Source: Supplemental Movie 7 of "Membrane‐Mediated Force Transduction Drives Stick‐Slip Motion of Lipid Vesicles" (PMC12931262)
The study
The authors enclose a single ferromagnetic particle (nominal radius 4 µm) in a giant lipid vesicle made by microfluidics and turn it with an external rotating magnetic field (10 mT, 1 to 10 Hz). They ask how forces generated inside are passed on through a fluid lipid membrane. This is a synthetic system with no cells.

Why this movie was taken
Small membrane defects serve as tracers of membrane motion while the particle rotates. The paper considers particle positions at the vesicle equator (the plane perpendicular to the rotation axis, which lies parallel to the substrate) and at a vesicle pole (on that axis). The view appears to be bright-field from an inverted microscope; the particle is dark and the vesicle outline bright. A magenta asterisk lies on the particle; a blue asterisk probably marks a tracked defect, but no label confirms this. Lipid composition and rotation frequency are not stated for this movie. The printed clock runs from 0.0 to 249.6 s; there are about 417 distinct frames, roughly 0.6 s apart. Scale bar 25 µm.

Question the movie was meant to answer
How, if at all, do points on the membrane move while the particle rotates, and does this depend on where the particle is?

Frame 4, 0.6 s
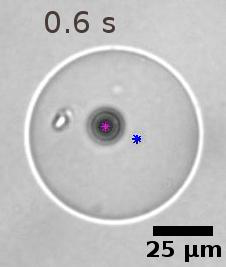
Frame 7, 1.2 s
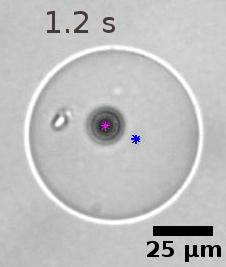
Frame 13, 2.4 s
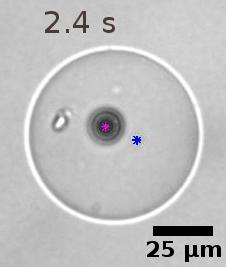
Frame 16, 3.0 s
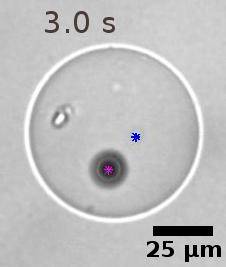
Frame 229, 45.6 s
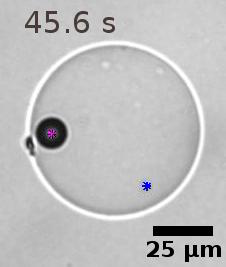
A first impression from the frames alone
The particle climbs toward the pole at a nearly uniform rate from the start, so there is hardly a pure equatorial phase. Seen: sampled distances from the vesicle centre along the axis are about 4, 9, 15, 19, 23 and 26 µm at 7, 14, 21, 28, 35 and 43 s. If the particle stays on the inner surface, this is close to 1.5 degrees of latitude per second, or roughly 3 µm of climb per circle. This corrects my summary, which put it near the equator until about 30 s. Known: a constant pull along the axis, resisted by constant drag, should slow as the cosine of latitude, about a twofold change over this range. Inference: no such slowing is obvious, so a uniform field gradient alone fits poorly. Coupling between rolling and spin about the membrane normal, or drag that changes with latitude, could contribute. The early membrane flow is therefore that of a migrating driver.

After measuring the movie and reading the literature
Spinning particle spirals steadily to the vesicle pole
In one lipid vesicle, a spinning magnetic particle drifts from the first turn towards one pole at a roughly constant angular speed, without the slowing that a constant sideways pull predicts; the authors already report such spirals, and in the two other vesicles measured the drift stops and starts.

A magnetic particle spun inside a lipid vesicle circles on the inner surface. The first reader noticed that in Movie 7 it also climbs from near the equator to a pole at an even pace, without the slowing that a constant pull would give. The tests that would settle the cause, reversed rotation and a field map, cannot be run on these movies.

The observation holds for this one vesicle. I tracked particle and outline in all 417 frames. The particle rests about 7 degrees off the equator, starts circling just after 2.4 s and climbs from the first orbit without a pause. After correcting a 3.7 degree tilt of the orbit, a constant rate of about 1.3 degrees per second fits 3-43 s better than a rate falling with the cosine of latitude, by 26-32 AIC units per frame. Neighbouring frames are not independent. On orbit averages the gap is 9-16 units for five of six starting frames and only 1-5 for the sixth. The evidence against the cosine law is therefore good but not overwhelming over this stretch; it is stronger to 60 s. The pace itself varies from 1.1 to 1.8 degrees per second.

The interpretation is partly right. A constant pull with constant drag fits poorly. Drag that falls towards the pole, or a push from the flow that grows with latitude, could each repair it; neither was measured. The 'migrating driver' point is weak, because the climb is about 0.7 µm/s against 50 µm/s along the orbit.

The even climb is not general: 1 of 3 measured vesicles. In Movie 1 the particle stalls near 21 degrees for about 80 s, resumes, and stalls again near 52; in Movie 6 it stalls near 19. The stalls speak against a constant pull, but my preferred form does not predict them either. All three vesicles drift to the same image side, a one-in-four chance event that hints at a set-up bias.

The source paper already reports the behaviour: particles leave the equator, spiral to a pole, reach it in 35% of DOPC vesicles and otherwise settle at intermediate latitudes, which it links to a Hill vortex. Fig S6 plots drift speeds, with a 5 Hz point close to mine. Not found there: latitude against time, or that drift here begins with rotation and not after an equatorial phase. Fig 6A, labelled equator, is timed 5.3 s, when the particle is already off the midline.

This is a sound measurement of a reported effect, with a small unreported detail. The group's earlier paper on polymer vesicles was not available to me and may contain the law of the climb.

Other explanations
1. Constant axial pull alone, constant drag. Against: per-frame and most orbit-mean fits, stalls in Movies 1 and 6, Helmholtz coils, nominally uniform. For: one of six orbit-mean series hardly separates it from a constant rate; it fits Movie 6 over its whole length slightly better than a constant rate (3 AIC units, both poor); same-side drift; off-centre rest positions. 15%.
2. Constant pull with drag or gap falling towards the pole. Needs about threefold lower effective drag by 57 deg. Not excluded; gap and z unmeasured. 20%.
3. Pure instability of a symmetric equator, rate ~ sin(2 x latitude). Against: nearly full rate already at about 12 deg; rms 2.4-2.5 px. 5%.
4. Tracking, tilt or scale artefact. Circle SD 0.03 px; tilt fitted; preference for a constant rate kept at radii of 68, 69 and 70.8 px, though rates above about 55 deg do depend on the radius. 10%.

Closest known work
Nearest opened: PMC12931262 (source). Same: the poleward spiral, its speed and a Hill-vortex explanation. Left as new: only the latitude-time curve of this vesicle and the fact that its drift begins with rotation. The source's reference 33 (solid-like PEG-PLA vesicles) is the nearest prior result as the source describes it; my searches did not find it, so it is unread and may contain the climb law. PMC9586970 (opened by keyword): rollers in circular microchannels change or reverse direction and tend to the sides; no sphere, no pole. PMC12407311 (opened by keyword): magnetic cluster in a rolling droplet; no polar drift in the passage returned. PMC13018285 (not opened): backward sliding of rollers in viscoelastic fluid; title and opening only.

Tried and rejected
A full 3D orbit fit left about 6 px residuals in y because orbital speed is uneven, so I used only the tilt-corrected axial coordinate. Latitude from the half-range of y is biased by 0.6 s sampling and was used only for the late decay. My first circle fits in Movie 1 failed in about half the frames; a check refits all of them with a fixed radius (centres within 0.6 px of the good fits) and shows a second stall near 52 deg. Within single drifting segments of Movies 1 and 6 the constant and cosine laws mostly cannot be told apart; the exception is Movie 1, 125-215 s, favouring constant by 14 units. 'The early membrane flow is that of a migrating driver' is weak: climb is about 1% of orbital speed, so the force direction hardly changes; the driver being off the equator matters more (inference). I dropped my earlier wording that all three vesicles are DOPC; the supplement names DOPC for Movies 1 and 6 only.

